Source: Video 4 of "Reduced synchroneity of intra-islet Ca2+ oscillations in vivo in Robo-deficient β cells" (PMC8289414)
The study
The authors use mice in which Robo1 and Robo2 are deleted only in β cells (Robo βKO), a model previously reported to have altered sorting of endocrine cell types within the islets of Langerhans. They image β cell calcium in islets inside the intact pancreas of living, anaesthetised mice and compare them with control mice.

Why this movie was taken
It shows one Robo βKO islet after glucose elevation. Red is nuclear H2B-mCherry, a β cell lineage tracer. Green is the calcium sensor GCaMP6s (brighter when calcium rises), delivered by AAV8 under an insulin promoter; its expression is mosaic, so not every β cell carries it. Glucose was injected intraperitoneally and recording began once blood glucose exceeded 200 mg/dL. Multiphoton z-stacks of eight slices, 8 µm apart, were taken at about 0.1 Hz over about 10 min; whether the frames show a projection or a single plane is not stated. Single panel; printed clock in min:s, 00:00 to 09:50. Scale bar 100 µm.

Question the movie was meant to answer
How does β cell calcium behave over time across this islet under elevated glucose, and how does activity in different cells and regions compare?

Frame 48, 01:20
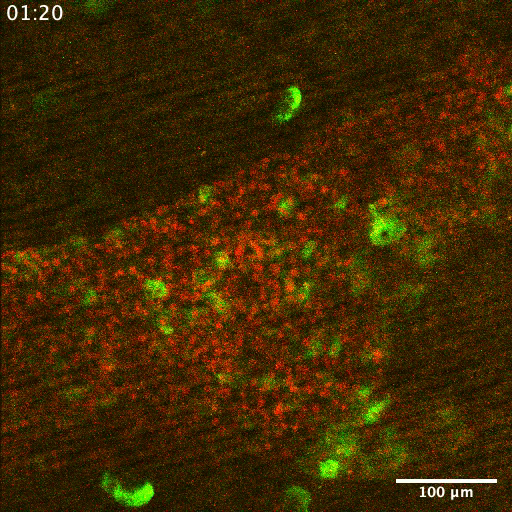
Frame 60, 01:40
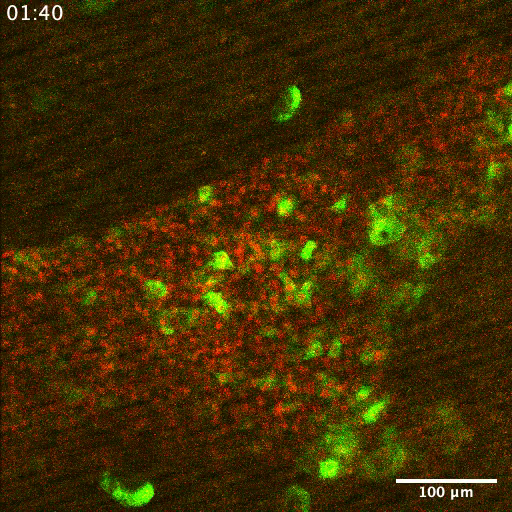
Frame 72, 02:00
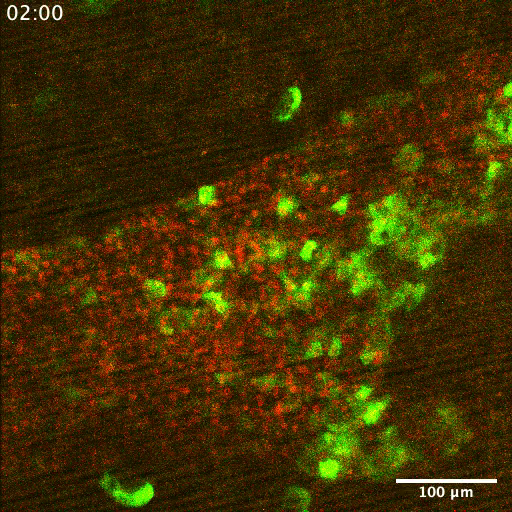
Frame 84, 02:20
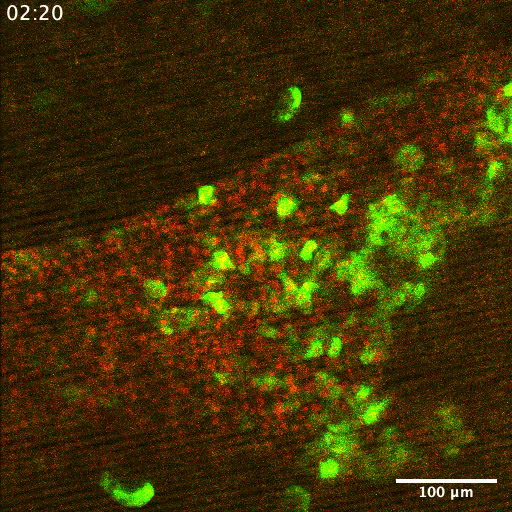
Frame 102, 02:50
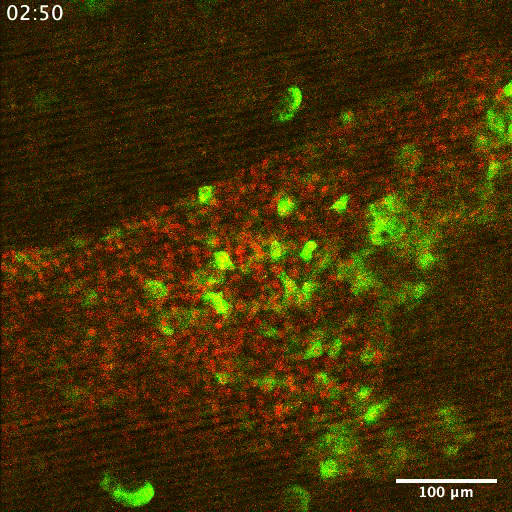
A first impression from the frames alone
The lower margin seems to run a slower cycle than the rest of the islet, or to skip every second one. Frames: the margin is strongly active from about 01:20 to 03:00. It joins only weakly in the restart at 04:50-05:30 that engages most of the islet. Its next strong phase runs from about 06:30-06:50 to 08:30. Its strong onsets are therefore a little over five minutes apart, whereas the main islet restarts at 01:30, 04:50 and 08:00. At 08:00 the margin was already bright, so it was not restarted with the others. Inference: this weakens my summary's 'shared slow drive', because the slow oscillation itself may differ between regions. Other explanations are cycle skipping under a common drive (failing to reach threshold once), or local differences in glucose delivery. Connexin36 coupling normally tends to align slow oscillations, so two slow periods in one continuous islet would be a stronger desynchronisation than jittered fast bursts. Only two margin phases are recorded.

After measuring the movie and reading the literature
One islet region drops out of slow rhythm
In one mutant mouse islet a patch of insulin cells at the lower edge shared one slow calcium wave with the rest, then came on late and stayed on while the rest switched off, making two waves in ten minutes where most of the islet made three.

The test that would decide the mechanism, a recording long enough for several margin cycles together with a coupling or metabolic measurement, does not exist here. The cause is untested. The timing mismatch itself is clear.

β cells in a healthy islet usually switch slow calcium phases on and off together. In this Robo βKO islet, all 14 measured regions of the lower margin had two active phases, starting at about 73 and 363 s. In the main islet 57 of 67 regions had three, starting at about 95, 310 and 476 s; the other ten had one, two or four. Between 430 and 460 s the margin was near maximum and the main islet near minimum, without overlap. The two groups moved together during the first phase and were uncorrelated afterwards. Drift is under one pixel, and margin red fluorescence is unchanged when the margin is silent.

The first reader's timing needs correcting. The margin entered the second phase about 50 s late and then failed to switch off, staying active into its neighbours' third phase. Its onsets are 290 s apart, not over five minutes and not the 380 s that skipping predicts. Decay at the start of the movie suggests that both regions had just completed a cycle of similar length (about 250 and 240 s), after which the margin's lengthened to 325 s and the main islet's shortened to 193 s. That favours a phase slip over a stable slower clock, but the starting decay is small and only 9 of 14 margin regions could be used. A slower clock remains possible.

Video 5, also Robo βKO, shows a related mismatch: 8 of 11 middle-lobe regions start an extra phase near 255 s and none of 18 right-lobe regions do. However, only 4 of those 11 gave exactly three onsets, and shared switch-offs were inconsistent. In two controls and one synchronous knockout, 184 of 195 regions had their islet's common count.

Anatomy may contribute. Collagen runs beside the margin, but the functional border lies within the β cell nuclei, and the elongated cell on the islet side of the fibres follows the rounded cell.

The authors already plot this region in Figure 4C-D and describe distinct areas that oscillate with near but not distant neighbours, proposing reduced coupling through fewer β-β contacts. I did not find regional cycle counts discussed; Supplementary file 2 was unavailable. Slow waves in normal slices are mostly global, and Cx36 loss reduces synchrony. What remains new is a modest detail in one islet, with partial support from a second.

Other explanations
1. Stable slower period at the margin, about 25%. For: onsets 290 s apart; the right-hand group also about 295 s with a steady 65-80 s lag. Against: two onsets only; the extrapolated earlier cycle is as short as the main islet's.
2. Exact skipping of every second restart, about 5%. Predicts 380 s and an onset at 476 s; measured 290 s and 363 s in 14 of 14 ROIs.
3. Anatomical separation (deeper lobe, collagen), about 13%. For: Figure 4A shows collagen fibres passing the rounded cell and the right-hand group; margin nuclei are dim, probably deeper; Video 5 is lobed. Against: the elongated cell lies on the islet side of the fibres yet follows the rounded cell (r=0.98), and the boundary lies above the fibres. But synchronous Video 6 also has a collagen band across the islet and stays in step.
4. Focus, drift, bleaching or display, under 2%. Margin red is 79.5 at 10-50 s, 78.1 at 290-330 s, 80.5 at 550-590 s; shift under 1 px. Up to 17-19% of margin pixels saturate at peak, affecting height, not timing.
5. Local glucose delivery. 2-NBDG arrives evenly in other islets; not tested here.
6. Ten-second sampling: distorts fast bursts, not 3-5 min envelopes.

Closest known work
Nearest opened: PMC8289414 (the source). Same islet, same region mapped and traced as a separate correlated area. Left as new: only the description that the slow phase count differs (2 versus 3) because the region starts late and stops late.
PMC8021717 (passages read): normal mouse slices; slow waves 'mostly global', fast activity more segregated. Here the slow phase itself splits regionally, in a mutant in vivo.
PMC10803032 (passages read): Cx36+/- and Cx36-/- islets have sparser functional networks and reduced synchrony; regional slow periods not found in those passages.
PMC8118513 (passages read): simulated cells have different intrinsic frequencies when uncoupled; model, single-cell level.
PMC9274093 (passages read): NOD islets with lower Ca2+ coordination; no regional periods found.
PMC7661732 (abstract only): partial synchronisation of glycolytic oscillations in yeast.
Ravier 2005 and Benninger 2008 (Cx36 loss) were not opened, so regional slow periods may already be shown there.

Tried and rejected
Focus or drift. Exact skipping. A hidden normal 04:50 margin burst: margin levels at 290-330 s are mostly at baseline. One collagen septum as the boundary. A -110 s 'best lag' in the second half, not trusted because cycle counts differ. Fast coupling between margin and main (high-pass r 0.60 early, 0.16 late), not used because 10 s sampling aliases fast bursts. My earlier statement that Video 5 shows a clean 3-versus-2 count with shared offsets: narrowed, because single ROIs support the extra middle-lobe phase but not the count or the 540 s offset.

